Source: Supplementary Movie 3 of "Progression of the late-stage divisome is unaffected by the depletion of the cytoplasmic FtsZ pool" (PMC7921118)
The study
FtsZ is a cell division protein that assembles into a ring at the future division site and exchanges subunits with a cytoplasmic pool. The authors use the antibiotic ADEP, which activates the protease ClpP to degrade FtsZ and so lowers this pool, to ask what role the pool plays in division of rod-shaped bacteria.

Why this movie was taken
It is one of three time-lapse movies of exponentially growing B. subtilis strain 2020, which makes GFP-tagged FtsZ from an extra gene copy, treated with 0.25 µg/ml ADEP2 on agarose containing the drug. Single panel: phase contrast (grey) overlaid with GFP-FtsZ fluorescence (green). Open and filled arrows mark sites the authors chose to follow, in two categories. The printed clock runs from 0 to 80 min over 17 frames (about 5 min apart, if evenly spaced); imaging started about 15–20 min after ADEP was added. Untreated cells divide about every 30–45 min on such slides (the paper does not say whether this figure is for untreated cells only). Scale bar 5 µm.

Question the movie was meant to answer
What happens over time to each FtsZ ring, and to the cell at that site, during ADEP treatment?

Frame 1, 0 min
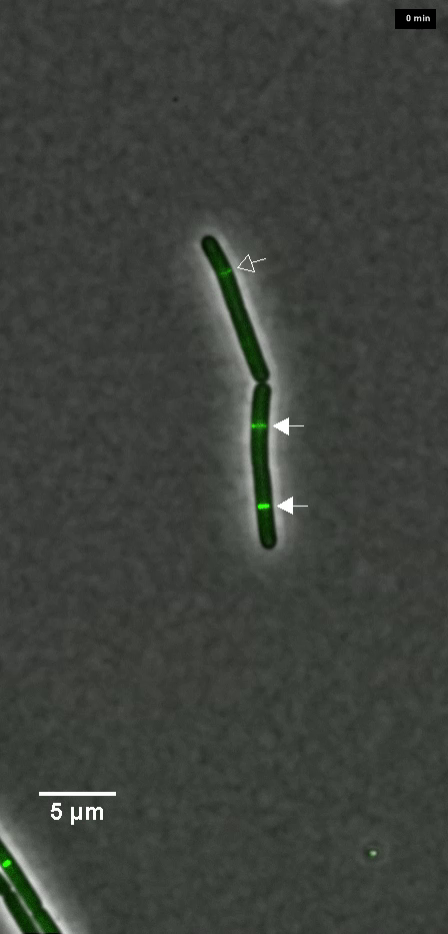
Bacillus subtilis divides by assembling the tubulin-like GTPase FtsZ into short treadmilling filaments at the future division site. This Z-ring recruits the septal wall-synthesis machinery, which builds a cross-wall inward as the ring narrows. The filaments continually trade subunits with cytoplasmic FtsZ, and here GFP-FtsZ reports both ring and pool. ADEP opens ClpP so that it degrades FtsZ without its usual regulatory partners. The experiment asks whether a ring can persist, or finish a septum, as its supply drains.

Drug exposure has already lasted 15–20 min, yet these cells still hold assembled rings and diffuse cytoplasmic signal. Two rods, each roughly 10 µm long, remain joined at a pinched, nearly completed separation. Each rod has a very shallow waist at its middle, on both flanks, where diffuse GFP-FtsZ also dips, so each is probably two chained cells with an older cross-wall between them. The lower rod's two rings then sit near the middle of its two cells. The ring nearer the free pole is bright and only about 0.7 µm across in a cell about 1 µm wide, so it is probably already constricting; its neighbour is dimmer and spans the width. The upper rod's single ring, also near the middle of one cell, is faintest, probably a young ring or one already losing subunits. No marked site shows clear envelope constriction, so the rings' fates are still open.

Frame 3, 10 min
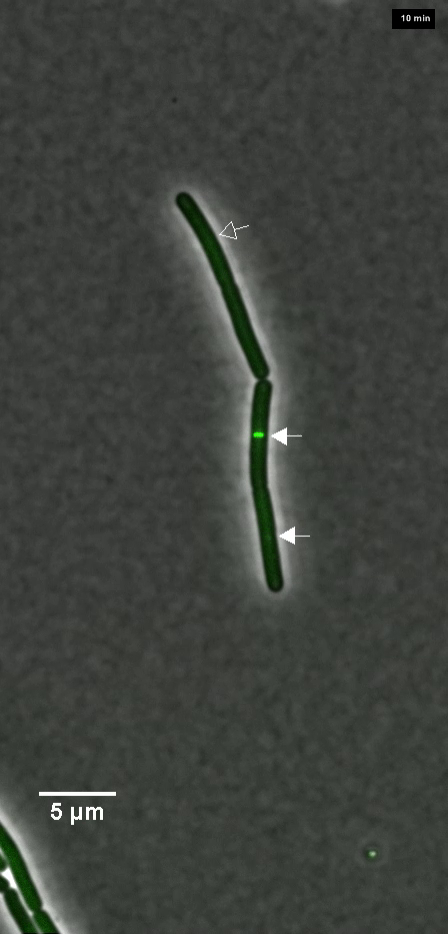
The three rings now part ways, as expected if a ring's stage determines whether it can outlast the loss of FtsZ supply. In the lower rod, the ring nearest the free pole contracts from a short bar to a central focus by 5 min, losing over half of its GFP-FtsZ, and is almost gone by 10. This inward closure supports the earlier guess that it was already constricting. It probably built a septum, though no envelope pinch confirms one yet; *B. subtilis* often splits its cross-wall later. A bright ring in a neighbouring cell at the field edge shrinks to a faint spot over the same 5 min.

The other lower ring brightens by 5 min at full width, gaining little in total signal, and then narrows to about 0.65 µm by 10, so it can still concentrate FtsZ and has probably begun constriction. The upper rod's faint ring instead loses about 70% of its signal by 5 min while still spanning the cell, and then disappears, consistent with an immature ring losing subunits faster than the pool replaces them.

Both rods lengthen by roughly 30%, so ADEP has not stopped growth. The waists midway along both rods deepen, which supports two chained cells in each. Diffuse GFP persists, but cannot by itself measure how much usable FtsZ remains.

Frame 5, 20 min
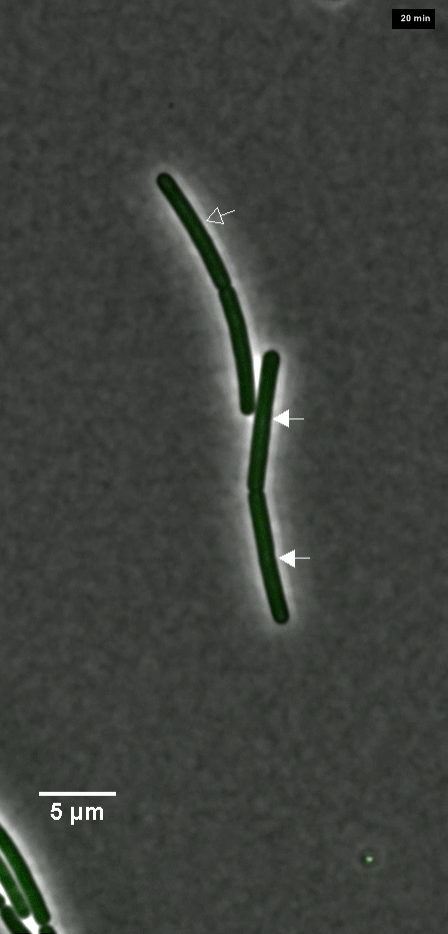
The second lower ring now closes in the way a constricting ring should, despite ADEP. Its FtsZ gathers from a bar into a central focus by 15 min, losing more than half of its total signal on the way, and is gone by 20, supporting the earlier guess that constriction had begun. It probably drove a septum inward, recycling part of its own subunits with little help from the pool. Neither filled-arrow site is pinched yet, so a completed cross-wall remains unproven; a ring that collapsed just before closure would look similar.

Meanwhile the waists midway along both rods sharpen into notches, at places where no FtsZ ring was seen. These are probably older septa being split by wall hydrolases, a step that does not need a ring. The two rods are therefore four cells in two chains, and the upper rod's lost ring lay near the middle of one of them. The two chains have also come apart at their old junction and slid past each other. Growth adds about another 30%, yet no new rings form, consistent with a pool too depleted to start one.

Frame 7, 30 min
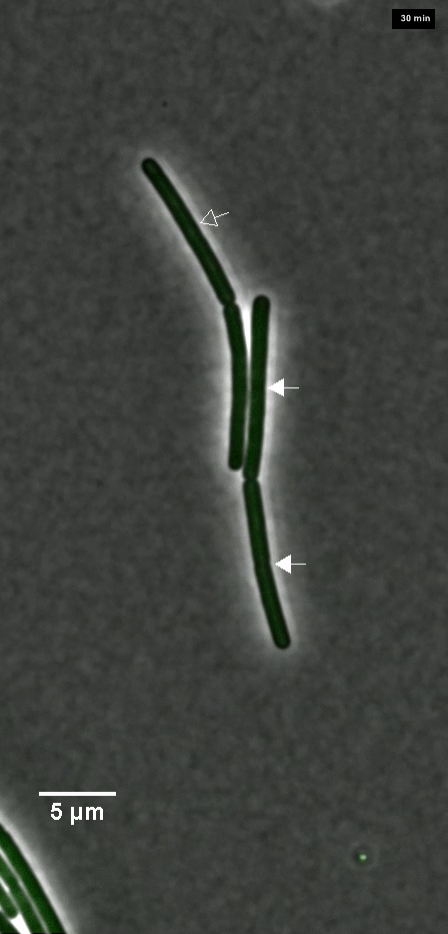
The chains are now growing without assembling any FtsZ rings, while septa made earlier carry on toward cell separation. Each of the four cells lengthens by about 30% in 10 min, to about 10–12 µm. That implies doubling in under half an hour, so wall synthesis along the cell sides and general metabolism look healthy. GFP-FtsZ stays diffuse, with no band at the marked sites or elsewhere. The pool is probably too low to start rings, although remaining fluorescence may include GFP fragments that cannot polymerize.

At the lower filled-arrow site, where the first ring closed, the cell develops a slight bend, perhaps with a faint indentation. This is the first hint that a completed cross-wall is beginning to split there, some 20 min after its ring vanished. The later-closing filled-arrow site is still smooth, as expected if splitting lags closure. The open-arrow site is also smooth, so smoothness alone cannot yet distinguish a hidden septum from none. The older junctions deepen as their new poles round up.

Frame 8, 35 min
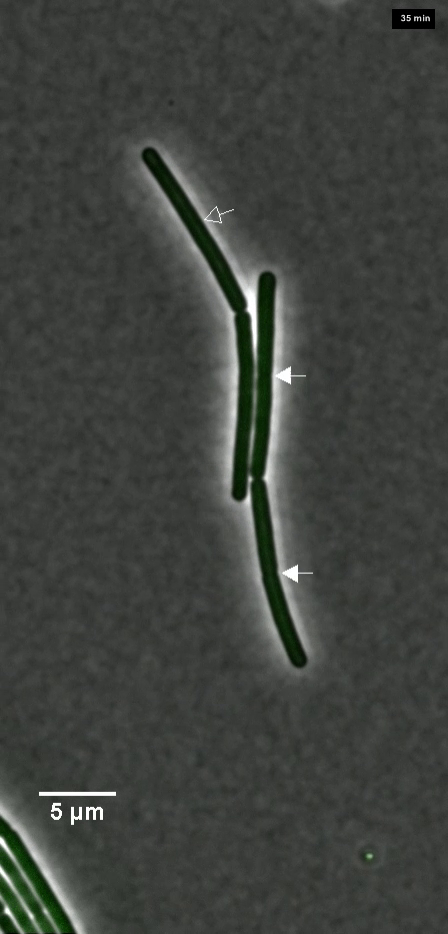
The cells keep elongating without assembling new rings, and the septum at the lower filled-arrow site is now probably beginning to split. All four lengthen by about 13% in 5 min, to roughly 12–13 µm, so growth still continues at about the earlier rate after 50–55 min in ADEP. GFP-FtsZ stays diffuse, with no band at the marked sites or elsewhere.

The slight bend at the lower filled-arrow site, midway along its cell, is now a clearer kink, and a very shallow indentation cuts both flanks there. Bending alone would dent only the inner side, so hydrolases have probably begun to open a cross-wall, some 25 min after the ring vanished. The later-closing filled-arrow site is not yet clearly indented: its outline is slightly uneven, but the neighbouring chain lying alongside makes that hard to read.

The open-arrow cell also remains straight and smooth at the point where its ring dispersed. If that site lacks a septum, as suspected, this cell is now a single compartment about 12 µm long: it is filamenting, because growth continues while division cannot start.

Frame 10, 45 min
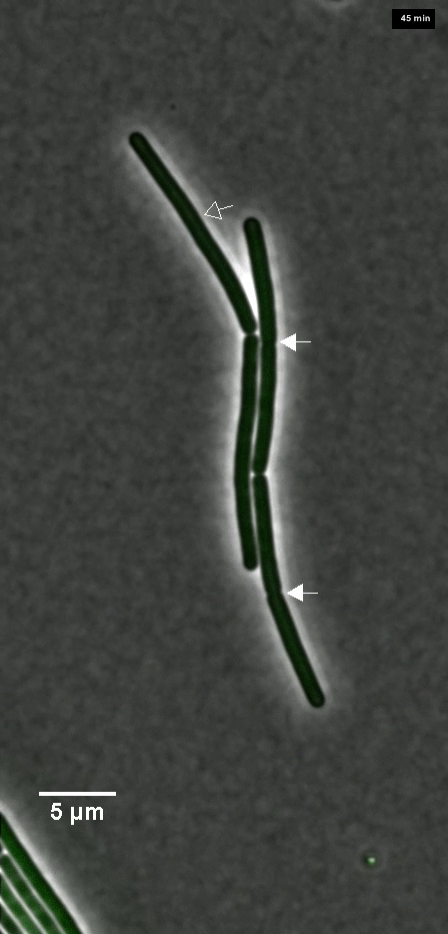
Cell separation is now progressing at the lower filled-arrow site, so its early-closing ring very probably left a cross-wall. The shallow notch there has deepened, with a slight step between the two halves, which simple bending would not produce. Hydrolases are probably splitting the septum from its outer edge, some 35 min after the ring vanished. The other filled-arrow site now joins it: the cell bends there and a shallow indentation cuts both flanks about equally, 25 min after its ring was gone. Pressure from the chain alongside could bend the cell, but would not narrow it evenly, so a younger septum is probably starting to split.

The open-arrow site stays smooth, as does the unmarked cell in the same chain, where no ring was ever seen. Both are now about 15 µm long and are probably filamenting as undivided compartments. All four cells gained roughly 24–25% in 10 min, doubling in a little over 30 min, so growth is only slightly slower than at the start, yet GFP-FtsZ forms no new bands. ADEP continues to block new ring assembly while leaving growth largely intact.

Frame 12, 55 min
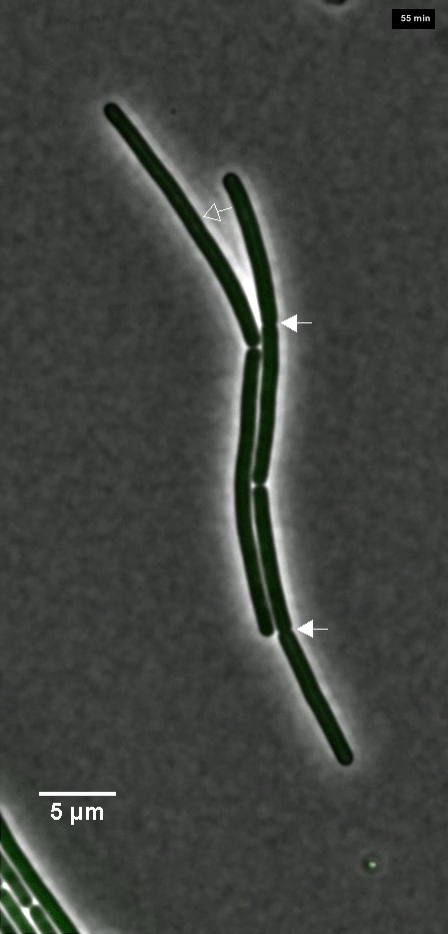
Cell separation now advances clearly at the lower filled-arrow site. Its notch deepens by 50 min, and by 55 min the two halves have rounded shoulders and are slightly offset, like new poles emerging from a split cross-wall. This firmly supports the idea that the early-closing ring finished its septum before hydrolases began opening it. The halves are still attached, each about 9.5 µm long.

At the later-closing filled-arrow site, the indentation seen at 45 min has deepened steadily on both flanks, to about the depth the first site had 10 min earlier. Its septum is therefore probably splitting too, about 10 min behind, which matches the gap between the two ring closures. The lower chain's free-end half also bends slightly where no ring was seen, but it does not narrow there, so a bend without a notch is not evidence of a septum.

The open-arrow cell and its unmarked partner stay smooth and reach nearly 19 µm, increasingly consistent with filamentation. All four cells gain roughly 22–23% in 10 min, marginally slower than before, and GFP-FtsZ forms no new rings after 70–75 min in ADEP.

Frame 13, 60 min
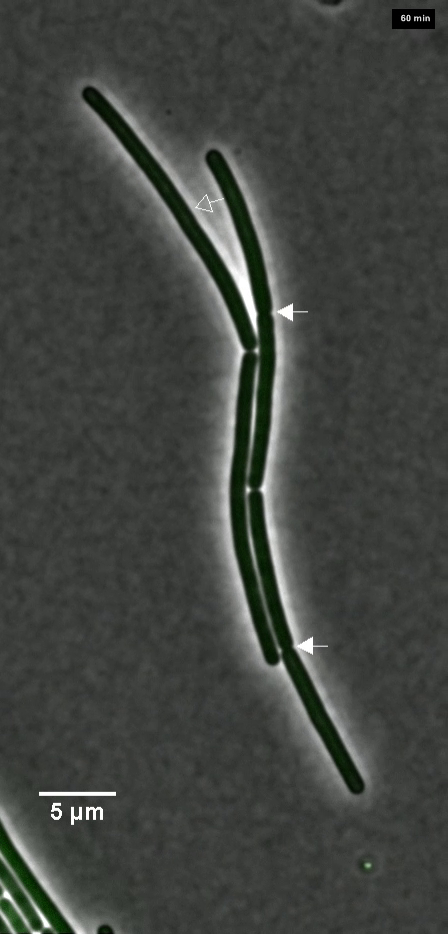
Hydrolases are probably still opening the cross-wall at the lower filled-arrow site. The notch there cuts in from both flanks, and the halves sit more offset with rounder shoulders, though they remain attached. This cell therefore appears to be finishing a division whose ring vanished 50 min ago, a step that needs no FtsZ.

At the later-closing filled-arrow site, the notch also deepens evenly from both flanks, with a small step in the outline and the first rounding of the shoulders beside it. That fits a septum being split rather than a bend, at a shallower stage than the first site.

The open-arrow cell and its chain partner remain smooth at about 20 µm, so the dispersed ring has left no sign of a septum. All four cells lengthen by roughly 9–10% in 5 min, a little slower than the 13% seen around 35 min. GFP-FtsZ forms no bands, even in these very long cells, so added length does not restore ring assembly.

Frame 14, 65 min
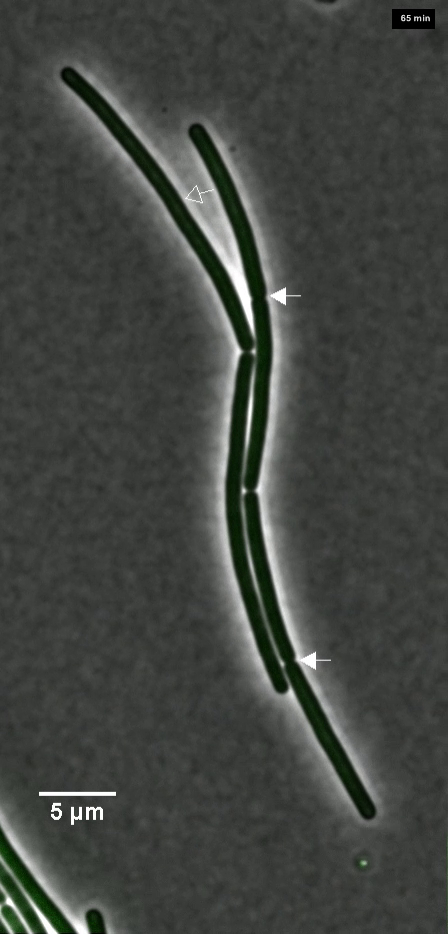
The cell at the lower filled-arrow site is still separating, but slowly. Its notch now opens on both flanks and the two rounded ends remain joined, consistent with hydrolases gradually cutting a cross-wall from its rim inward. Part of the offset between the halves may come from the neighbouring chain, whose growing free end pushes further past this junction.

The later-closing filled-arrow site keeps its two-sided notch with no clear further progress over these 5 min, as if this younger septum is being cut more slowly.

The open-arrow cell and its partner stay smooth at about 22 µm. All four cells add roughly 9% in 5 min, close to the previous interval. That implies doubling in about 40 min rather than under 30; the relative rate has drifted down steadily since the start, through prolonged ADEP or changing conditions on the slide. Even the two halves of the lower cell, now about 11 µm each, show no GFP-FtsZ band, so finishing one division does not restart the next.

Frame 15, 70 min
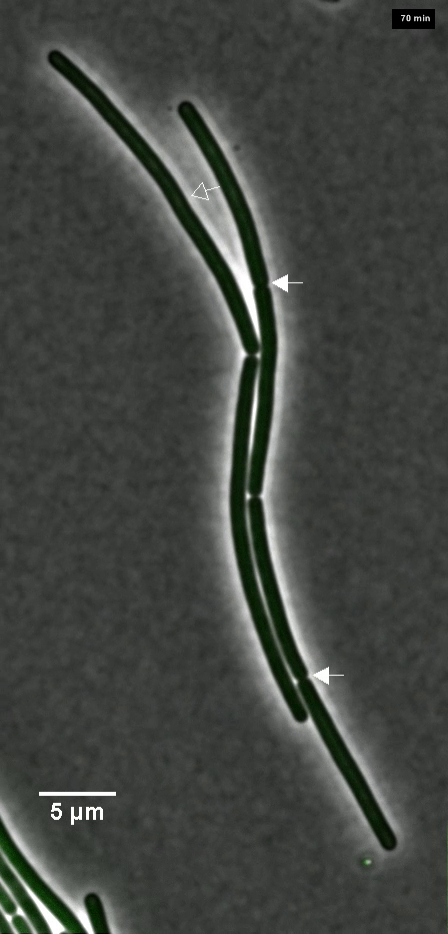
Both filled-arrow sites now look like septa being split, so the second constricting ring very probably finished its cross-wall too. At the later-closing site the notch on both flanks regains a slow deepening, and the halves meet with a sharper step and rounding shoulders. Its two-sided indentation was first clear at 45 min, about 25 min after its ring had gone; the first site's appeared at 30–35 min, 20–25 min after its own. That fits two septa entering hydrolase-driven splitting after a similar delay, neither needing FtsZ by then, although the second is now opening more slowly than the first did.

At the lower filled-arrow site the notch deepens only slightly and the halves are more offset, but they still touch.

The open-arrow cell curves gently near its mark, yet its outline stays smooth, so there is still no sign of a septum 60 min after its ring dispersed. It and its equally smooth partner reach about 24 µm. All four cells add roughly 8% in 5 min, and GFP-FtsZ remains diffuse: growth goes on without new rings.

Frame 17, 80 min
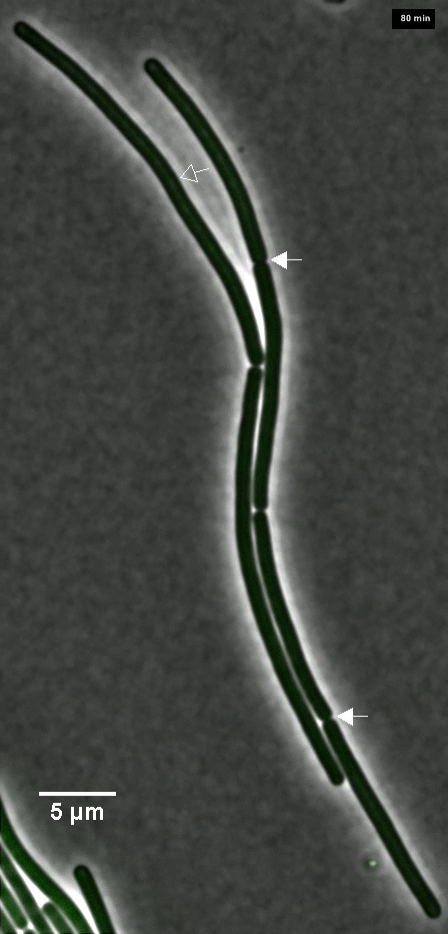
Cell separation now advances at both filled-arrow sites, so the two constricting rings very probably each left a complete cross-wall. At the later-closing site, the cell's indentation sharpens on both flanks and its halves become rounded, offset ends. At the earlier site, the new poles round further and sit side-stepped, but remain in contact.

The open-arrow cell bends a little more but stays unpinched at about 27 µm, 70 min after its ring dispersed. Both filled-arrow sites pinched within a similar or shorter time, so a septum there is unlikely. Its ring probably disassembled before building any wall.

Growth continues at roughly 16% per 10 min, without GFP-FtsZ bands. The three rings fit a pool needed to form and mature a ring but less once constriction is under way, when recycled subunits and active septal synthesis may suffice. The movie cannot show whether FtsZ was still needed in the last closing steps, and three rings are a small sample.

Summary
In *B. subtilis*, FtsZ filaments form a ring that guides cross-wall synthesis; wall hydrolases later split this wall. ADEP-activated ClpP degrades FtsZ, draining the pool that supplies the ring. At 0 min, after 15–20 min in drug, two rods held three GFP-FtsZ rings. Shallow waists midway along both rods already marked each as two chained cells. The lower filled-arrow ring, already narrower than the cell, shrank to a focus by 5 min and had almost gone by 10. The other filled-arrow ring brightened, narrowed by 10–15 and had gone by 20. The open-arrow ring lost about 70% of its signal by 5 min without narrowing and dispersed by 10.

No new rings appeared afterwards, yet all four cells kept elongating. The first filled-arrow site was shallowly indented on both flanks by 30–35 min and formed rounded ends by 55–80. The second was indented on both flanks by 45 and clearly notched by 60–80. The open-arrow cell reached about 28 µm without a pinch. Probably constricting rings completed septa, while the early ring failed and its cell filamented.

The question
The movie answers this partly. Ring fates are clear: frames 0–20 min show two rings contracting to foci before vanishing and one dispersing uncontracted. Cell outcomes are fairly clear: both contracting sites narrow symmetrically (from 30–45 min on), whereas the open-arrow site is still smooth at 80 min, 70 min after ring loss. So constricting rings very probably finished division under ADEP, while a less mature ring disassembled without division. This agrees with work using another inhibitor, where FtsZ treadmilling is needed to mature a ring and start constriction but not to finish it [PMC8079713].

Cross-walls were inferred from notches, without a membrane or wall label, and neither filled-arrow pair fully detached. Diffuse GFP does not measure intact FtsZ: its brightness fell only by about half while the cells lengthened more than fivefold, and eGFP itself resists ADEP-activated ClpP in vitro [PMC7327170]. Three rings and no untreated control leave the pool's stage-specific role supported but unproven.

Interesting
First, both filled-arrow sites became indented about 20–25 min after ring loss, so splitting may follow a set maturation delay independent of FtsZ. Later septa then opened more slowly: deepening from about 0.09 to 0.22 µm took roughly 18 min at the old mid-rod junctions, 23 at the first site and 35 at the second. Confidence is moderate, with few sites and blurred notches. Membrane and wall dyes in untreated cells and in mutants of the separation enzymes LytF, CwlS and LytE [PMC10653849] would test it.

Second, the second filled-arrow ring brightened before closing, under ADEP. Its peak rose about 40% but its summed signal only about 14%, so subunits mostly packed closer, with at most slight recruitment. Confidence is low, because display-scaled, compressed images give rough photometry; raw intensities and photobleaching recovery would settle it.

Third, relative growth slowed steadily, from doubling in about 27 min to about 45 min, equally in septum-forming and filamenting cells. Late ADEP toxicity, illumination or slide conditions could cause this, rather than division failure. I am fairly sure of the slowing, not its cause. Untreated, *clpP*-null and FtsZ-depleted cells imaged identically would help.

